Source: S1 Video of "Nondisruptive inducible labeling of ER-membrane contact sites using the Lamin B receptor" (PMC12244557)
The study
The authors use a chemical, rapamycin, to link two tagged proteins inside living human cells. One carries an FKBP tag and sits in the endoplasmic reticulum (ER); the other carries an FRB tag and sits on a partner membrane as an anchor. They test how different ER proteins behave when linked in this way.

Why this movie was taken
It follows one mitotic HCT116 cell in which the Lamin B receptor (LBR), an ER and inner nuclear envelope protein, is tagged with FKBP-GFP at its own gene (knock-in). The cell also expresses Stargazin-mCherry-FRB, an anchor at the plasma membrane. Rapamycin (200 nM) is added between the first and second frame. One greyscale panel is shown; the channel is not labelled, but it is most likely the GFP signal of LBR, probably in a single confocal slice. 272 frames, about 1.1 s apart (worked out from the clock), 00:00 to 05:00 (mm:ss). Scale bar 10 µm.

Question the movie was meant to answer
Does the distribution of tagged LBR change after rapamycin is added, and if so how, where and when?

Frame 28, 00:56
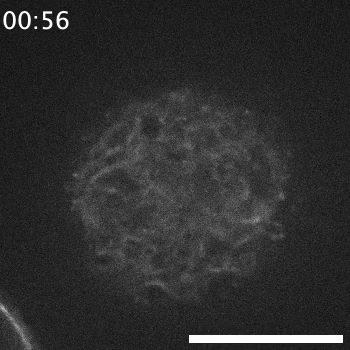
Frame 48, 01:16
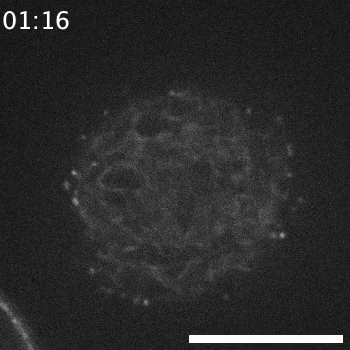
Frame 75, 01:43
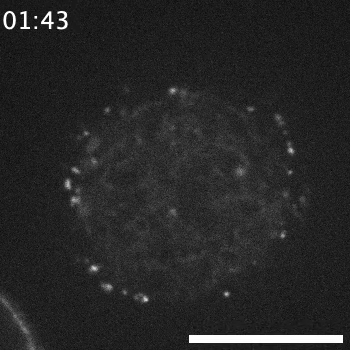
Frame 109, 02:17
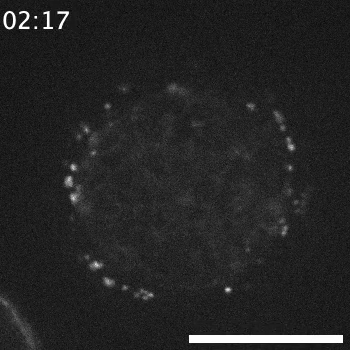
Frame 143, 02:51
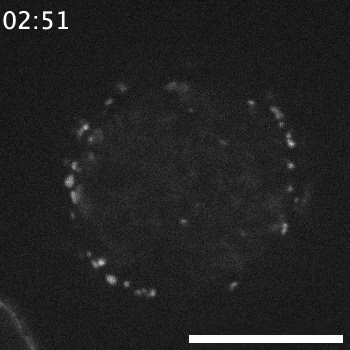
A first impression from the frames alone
LBR drains into small fixed surface patches and never zips along the plasma membrane. Seen: faint marginal spots at about 00:56 brighten in place, then keep their sites and wide gaps to 05:00 while internal ER strands fade. No continuous rim forms. Known: LBR stays in the ER bilayer, and rapamycin can link it to Stargazin only across a narrow gap. Inference: a strong ER-plasma membrane linker might be expected to pull more ER onto the surface and widen contacts like a zipper. Instead, tethered LBR appears to report a limited set of close ER-surface sites. If these sites existed beforehand, this pair would act as an inducible label for native contacts. Why bridging does not enlarge them strongly (limited ER supply, cortex as a barrier, LBR packing) is unexplained.

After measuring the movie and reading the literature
Linked protein lights up fixed ER–surface spots
When a drug ties the ER protein LBR to the surface of a dividing cell, LBR gathers in about twenty spots that stay near where they form while the surface between them stays dark; the source paper reports this and shows that such spots match existing ER contact sites.

The Lamin B receptor (LBR) sits in the ER of a dividing cell. Rapamycin ties it to an anchor in the plasma membrane. One might expect the ER to be pulled onto the surface like a zip. In this one cell, spots instead appear at the margin just before one minute, brighten in place and keep their gaps.

What is seen. About twenty tracks persist, and the lit fraction relative to the brightest spots stays near 0.2. Sites brighten from 32 to 87 grey levels while gaps dim. Median displacement is at most 0.28 µm once drift is removed.

What needs softening. Until frame 26 the interior dims just as a neighbouring cell's LBR rim does; only later does it fall to about half of it, so 'draining' is partly bleaching. Half-maximum area rises from about 0.11 to 0.15-0.20 µm² and some patches later look like groups of dots. Growth is not established, but neither is strict constancy.

What is not tested. No movie measures gap width, none shows why bridging fails to spread, and S1 has no contact marker. In S4 and S5, LBR spots fall on a contact marker (MAPPER) seen earlier but after drug, in 13 of 17 and 13 of 18 cases (chance about 5), while the anchor matches at chance in 12 of 12 comparisons. The strictly pre-drug match is modest in S4 (8 of 14, 11 of 17, 9 of 16) and weak to null in S5 (6 of 15, 4 of 14, 3 of 18). My data thus support pre-existence in one movie of two; the paper's 3D before-and-after data carry the rest. The no-anchor control lacks marginal spots by eye, but my automatic count could not separate it.

The source paper reports the finding. Its text describes ER fluorescence draining into clusters of constant number, size and brightness; Fig 1H-I shows what appears to be this cell and plots the clusters to 200 s; it concludes that LBR labels pre-existing contacts. The contrast with Sec61β is also there, as in PMC9066052. Tethers elongating cortical ER are known from PMC8995094. Why LBR does not zip is discussed as unresolved and disputed with a reviewer.

The reader inferred the paper's headline result correctly. What remains is late rearrangement inside patches, seen in one cell with ordinary explanations, and EM of ER-plasma membrane contacts with LBR linkage, which the authors say they did not undertake at that point. Interest is low.

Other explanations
(a) Anchor pre-clustered at the spots: 5%; anchor match at chance in 12 of 12 comparisons in 2 movies; paper reports minimal anchor clustering. Anchor not shown in S1.
(b) Drug makes new punctate contacts: about 10%; post-drug MAPPER precedes LBR in 2 of 2 movies, but strictly pre-drug clearly in 1 of 2; paper finds no rise in MAPPER. MAPPER is itself an artificial tether.
(c) Contacts enlarge modestly, masked by bleaching: 25%; for: area, peak counts, absolute-threshold margin; against: relative lit fraction flat, 90th percentile area falls, paper area roughly flat after about 100 s.
(d) LBR aggregates: 5%; paper finds no co-clustering of LBR-mCherry or Sec61β.
(e) Limited LBR availability stops zipping: open; reviewer argues for it, authors say expression level does not explain it.
(f) ER fade wholly bleaching: unlikely; interior falls twice as far as the one neighbour.

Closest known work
PMC12244557 (source, opened): same finding, explanation and open question; nothing substantial left as new. PMC9066052 (opened): same cell line, Stargazin-mCherry-FRB and rapamycin, but Sec61β as hook; ER is cleared to the plasma membrane with hundreds of tubules attached (the outcome the reader expected). PMC8995094 (opened): MAPPER and E-Syt tethers studied by EM; tethers elongate cortical ER, strongly after calcium-store depletion; average length unchanged at rest with some very long cisternae; not inducible, no LBR. PMC13523554 (abstract opening only): inducible ER-PM contact reconstitution with other dimerisers. Left over: behaviour of patches between 200 and 300 s, not plotted in Fig 1I.

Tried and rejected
Pre-drug imprint of sites in S1: r=0.18 with focus change, inconclusive. First S4/S5 correlation contaminated by inset boxes, redone masked. Automatic spot count in S2 vs S3 failed to discriminate and is not used. Bleach-corrected lit fraction rejected as proof of spreading. Ellipse residuals reach 13 px against a ±10 px band, so some spots may be missed. No repeated frames.

